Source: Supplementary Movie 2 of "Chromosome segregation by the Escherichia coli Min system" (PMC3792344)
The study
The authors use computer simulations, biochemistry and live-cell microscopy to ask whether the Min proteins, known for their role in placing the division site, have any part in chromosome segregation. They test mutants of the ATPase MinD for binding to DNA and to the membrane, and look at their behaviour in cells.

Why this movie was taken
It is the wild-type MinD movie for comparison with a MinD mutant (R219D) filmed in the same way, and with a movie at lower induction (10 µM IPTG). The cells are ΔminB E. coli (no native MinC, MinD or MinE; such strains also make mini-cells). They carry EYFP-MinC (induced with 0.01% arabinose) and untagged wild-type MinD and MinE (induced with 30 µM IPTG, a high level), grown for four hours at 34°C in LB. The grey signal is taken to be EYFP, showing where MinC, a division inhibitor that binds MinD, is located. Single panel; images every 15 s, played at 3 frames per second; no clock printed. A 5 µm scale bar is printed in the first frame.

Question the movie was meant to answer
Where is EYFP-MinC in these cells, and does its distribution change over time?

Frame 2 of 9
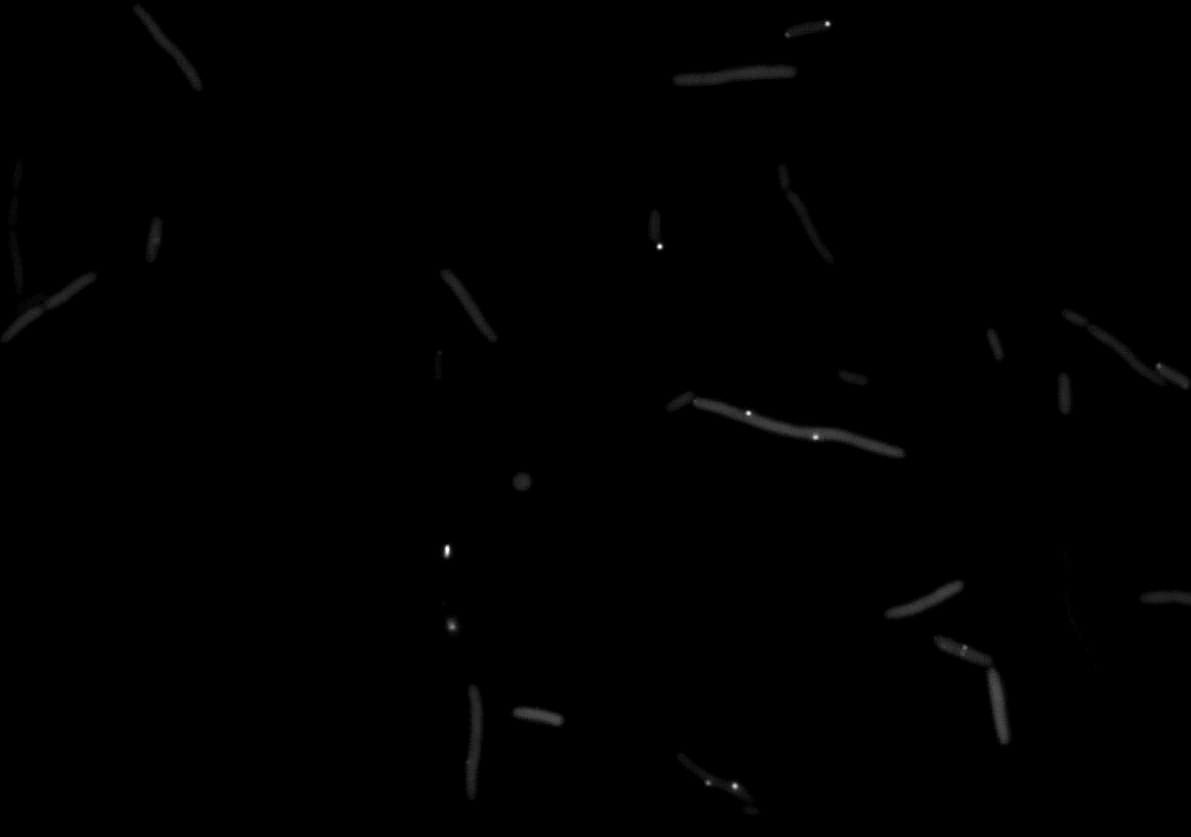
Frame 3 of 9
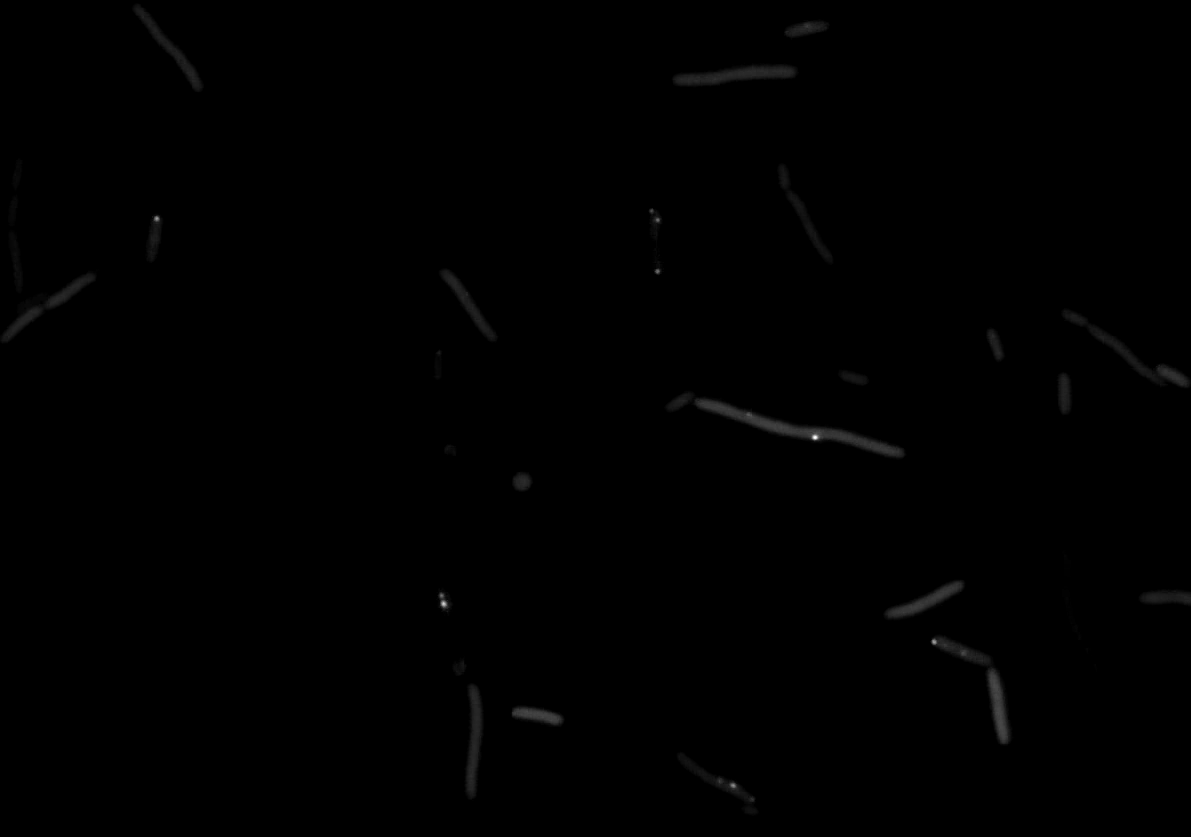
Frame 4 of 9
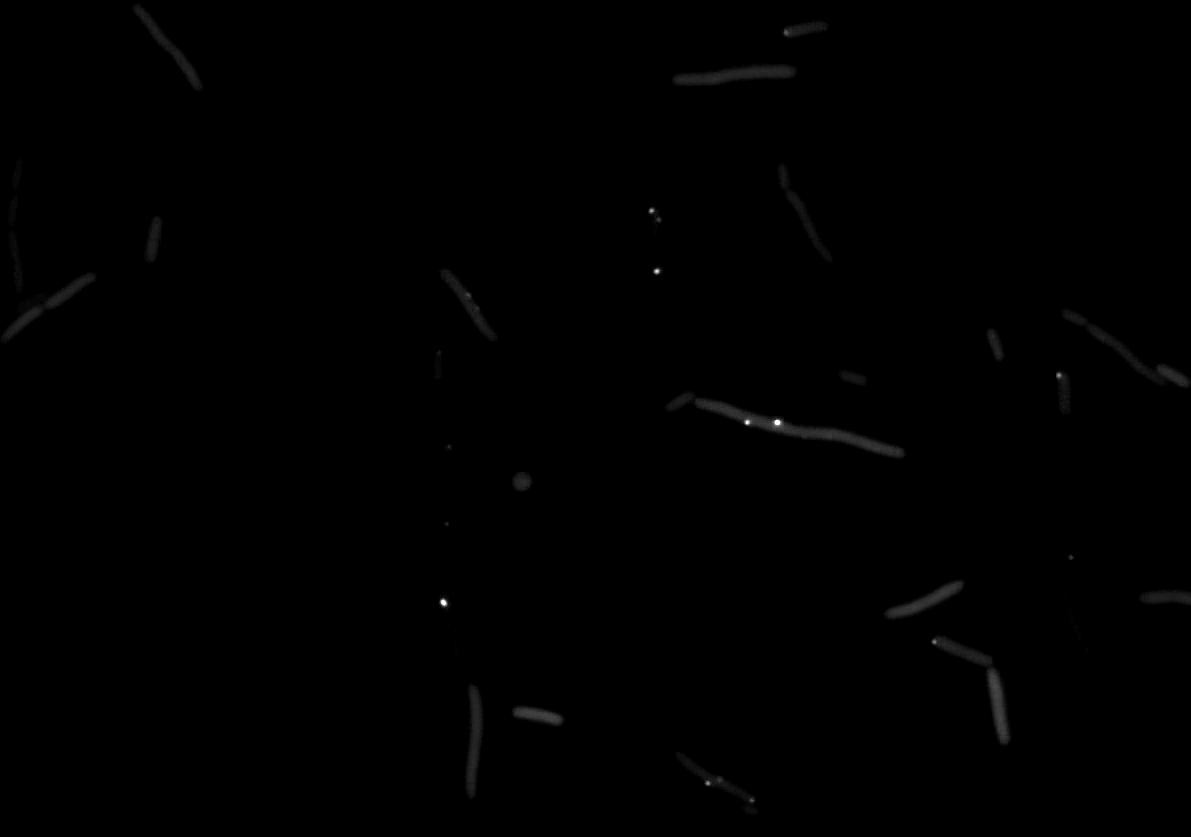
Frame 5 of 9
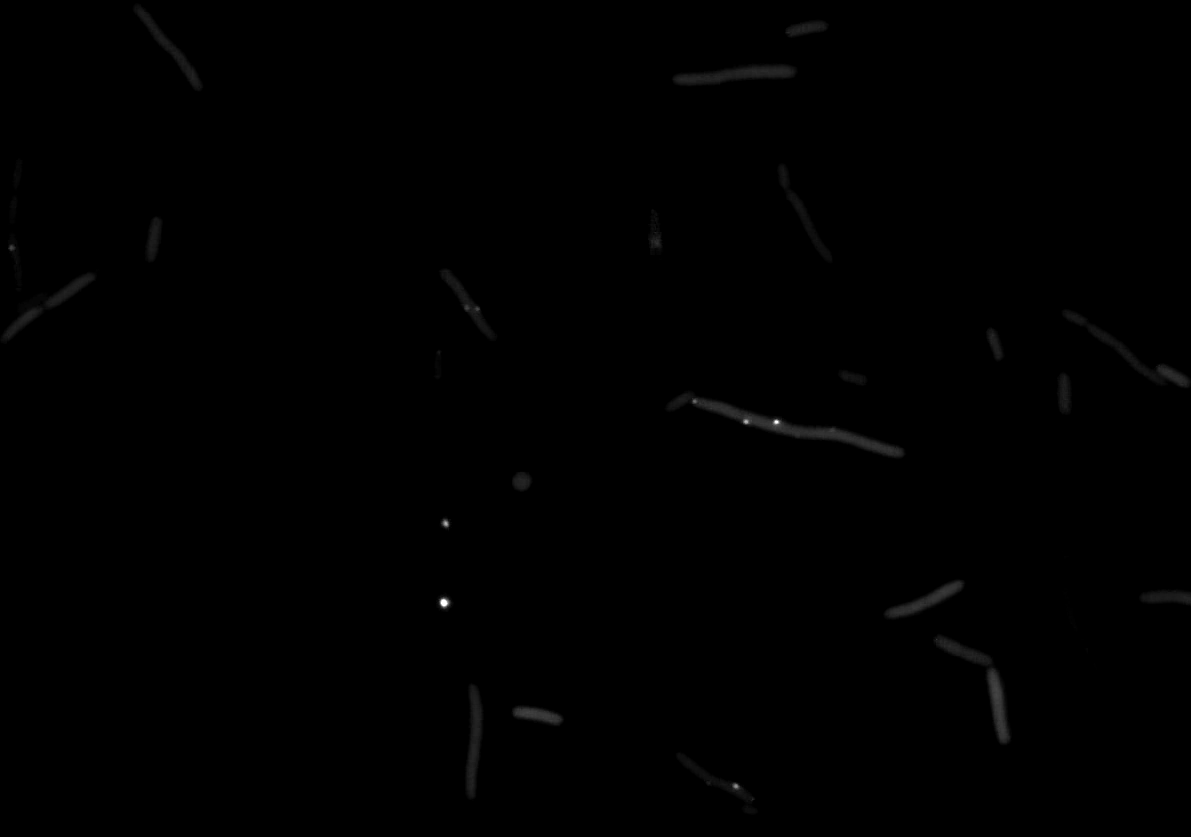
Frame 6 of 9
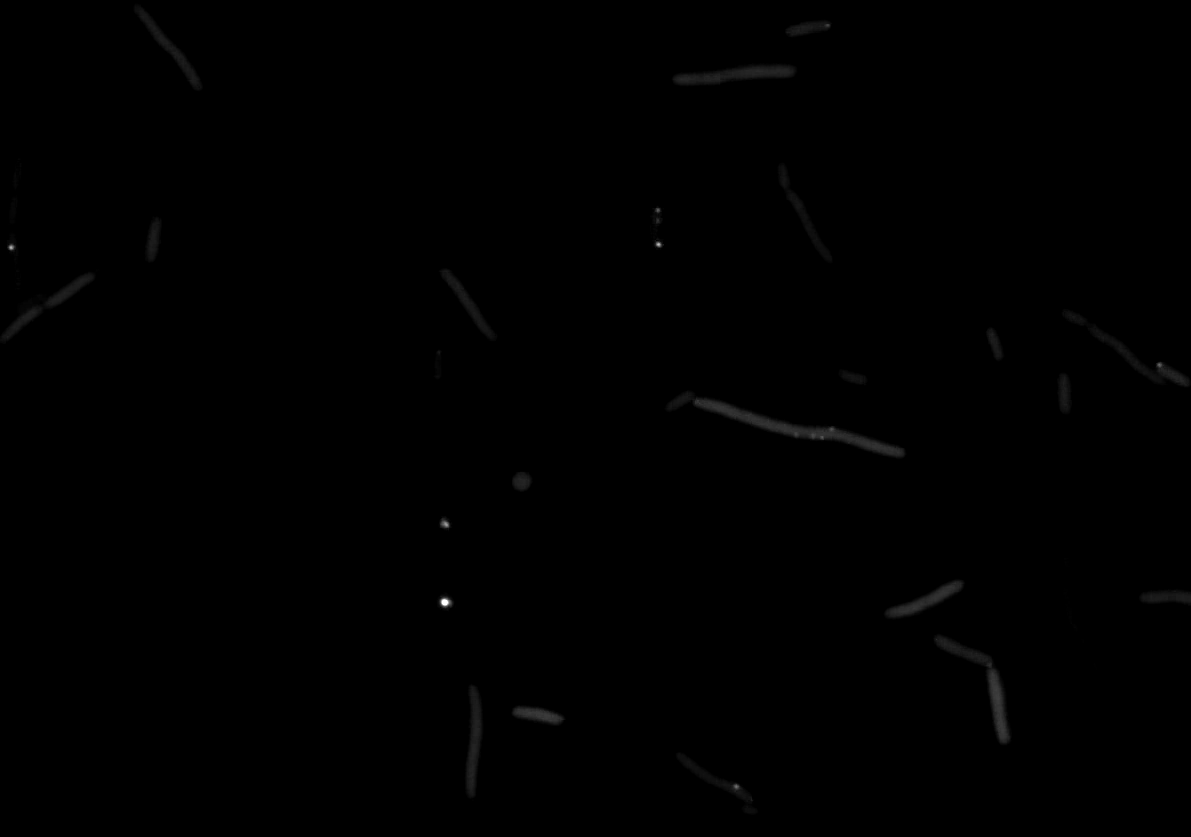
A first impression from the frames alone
A short rod may complete one pole-to-pole-to-pole cycle in about 60 s. Seen: the stronger focus is at one pole in frame 2 (a weaker one at the other), only weak central signal remains in frame 3, a focus is at the opposite pole in frame 4, none in frame 5, and one is back at the first pole in frame 6. The notes report only the frame 4 to 6 swap; adding frame 2 gives a full return. Inference: Min cycling may survive here at roughly the normal period, but carried by a small cluster with a diffuse interval between visits rather than by a broad polar zone. Frame 8 shows no clear focus where the rhythm predicts one, so the cycle is irregular, bleached below visibility or coincidental.

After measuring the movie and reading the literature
Protein spots at cell ends, without steady rhythm
In short E. coli cells with raised levels of the MinD and MinE proteins, small bright spots of MinC form at the cell ends while the rest of the cell usually dims, but the nine frames do not establish a 60-second rhythm.

The events are real in this one rod. Compact EYFP-MinC foci sit at the right pole in frame 2 (with a weaker left one), the left in frame 4 and the right in frame 6, with only a weak mid-cell band in frame 3 and nothing in frame 5. Two omitted frames matter: frame 1 has a mid-cell side focus and frame 9 a right-pole focus.

The 60-second cycle is not established. Its phase predicts a left focus in frame 8, which is blank, and none at the right pole in frame 9, which has one. Autocorrelation is -0.53 at 30 s, the right sign, but -0.10 at 60 s; permutation p=0.23. No short Movie 2 cell passes (0 of 9), while the same approach finds fast alternation in 3 of 7 short Movie 5 cells. Nine frames give little power, so a weak cycle remains possible. Three of five focus-bearing short cells show only a single polar episode.

What the pixels add is redistribution. In the rod, mid-cell signal is lower in all four polar-focus frames and higher in all five others. Extending this, polar and mid-cell signals move oppositely in 6 of 7 short cells with compact polar foci, individually significant in 3; one cell (x655,y228) shows no relation. Four focus-free cells in Movie 2 show no negative relation. But the sign is not unique to foci: broad patterns in Movies 3 and 5 give it too. So the spots draw on the cell's own pool, as any Min pattern would.

Foci are detected in 11 of 22 objects in Movie 2, many off the poles, in 2 of 9 at lower induction, and in 1 of 23 (static) in the R219D MinC movie. These are single fields with different display brightness. That MinD carries the clusters, that they nucleate by chance, and that Min level causes them are all inference.

The source calls the localization 'aberrant' and, in what I read, does not describe or plot it. The kind is known: randomly appearing and vanishing tight MinD clusters in PE-deficient cells, explained by nucleation (PMC1484588); stochastic pole switching in short overexpressing cells (PMC3854456); clusters or irregular oscillations with MinE-eYFP (PMC7276532). What is left is a MinC-reported instance in another condition.

Best reading: irregular, reversible, often polar clusters (about 70%); a weak 60 s oscillation about 20%; a faster undersampled one about 7%; artefact about 3%. Imaging at 1-2 s for several minutes, with MinD and MinE labelled, would decide.

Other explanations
1. A weak or irregular Min oscillation near 60 s carried by clusters (about 20%). For: R-L-R at 30 s spacing; lag-2 of -0.53 has the right sign, and -0.69 in x655,y228. Against: frame 8 should be left and is blank; frame 9 should be between visits and is right; lag 4 is not positive; p=0.23 and 0.11; once R is first, L then R has a 1 in 4 chance under random choice, and was picked after looking. 2. An undersampled cycle near 30 s (about 7%). For: 3 Movie 5 cells alternate almost every frame. Against: the rod has frames with no polar focus and mid-cell signal in frames 1 and 3. 3. Permanent aggregate moving in and out of focus, compression or bleaching (about 3%). Against: mid-cell signal falls when foci form and recovers afterwards in the rod; frame 9 is bright despite bleaching. Saturation affects few pixels per frame (2-30) and not the rod (maximum 207).

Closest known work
Nearest: PMC1484588 (opened in part). In PE-deficient cells MinD forms tight clusters that randomly appear and disappear on a minute timescale; modelled as nucleation from a supersaturated cytosolic pool. Same: compact, transient, irregular clusters. Differs: lipid mutant and MinD, not MinC with raised MinDE. PMC3854456 (opened in part): short cells overexpressing MinD and MinE switch stochastically between halves; differs in broad, long-lived half-cell distributions. PMC7276532 (opened): ΔminB cells at high MinCDE-eYFP induction, 90% with static clusters or irregular oscillations; differs because MinE carries the tag and aggregates, and those clusters do not move. PMC12263437 (opened in part): MinD/MinE phase diagram in vivo with standing, travelling, mixed or weak patterns; no punctate polar visits in the passages read. Left as new: only that EYFP-MinC shows brief polar clusters with simultaneous dimming of mid-cell signal in 6 of 7 short focus-bearing cells under MinDE induction, in cells with no stated lipid defect.

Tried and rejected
60 s period: not supported. Pole anticorrelation: none. Checks gave NaN for Movie 2 because of a bad bleach reference or a blanked cell; redone in checks. The brightest-pixel detector flags broad and bright cells; the compactness detector gives 11 of 22 objects in Movie 2, 2 of 9 in Movie 5, 1 of 23 in Movie 4, 2 of 17 in Movie 1 and 1 of 24 in Movie 3, with arbitrary thresholds, merged or mini-cell objects and different display brightness, so these are rough comparisons. A check's brightness flag also marks three broadly oscillating Movie 5 cells and one Movie 3 cell; the 7 focus cells are those also flagged as compact in a check. First crop missed the rod. P values are uncorrected for the number of cells.

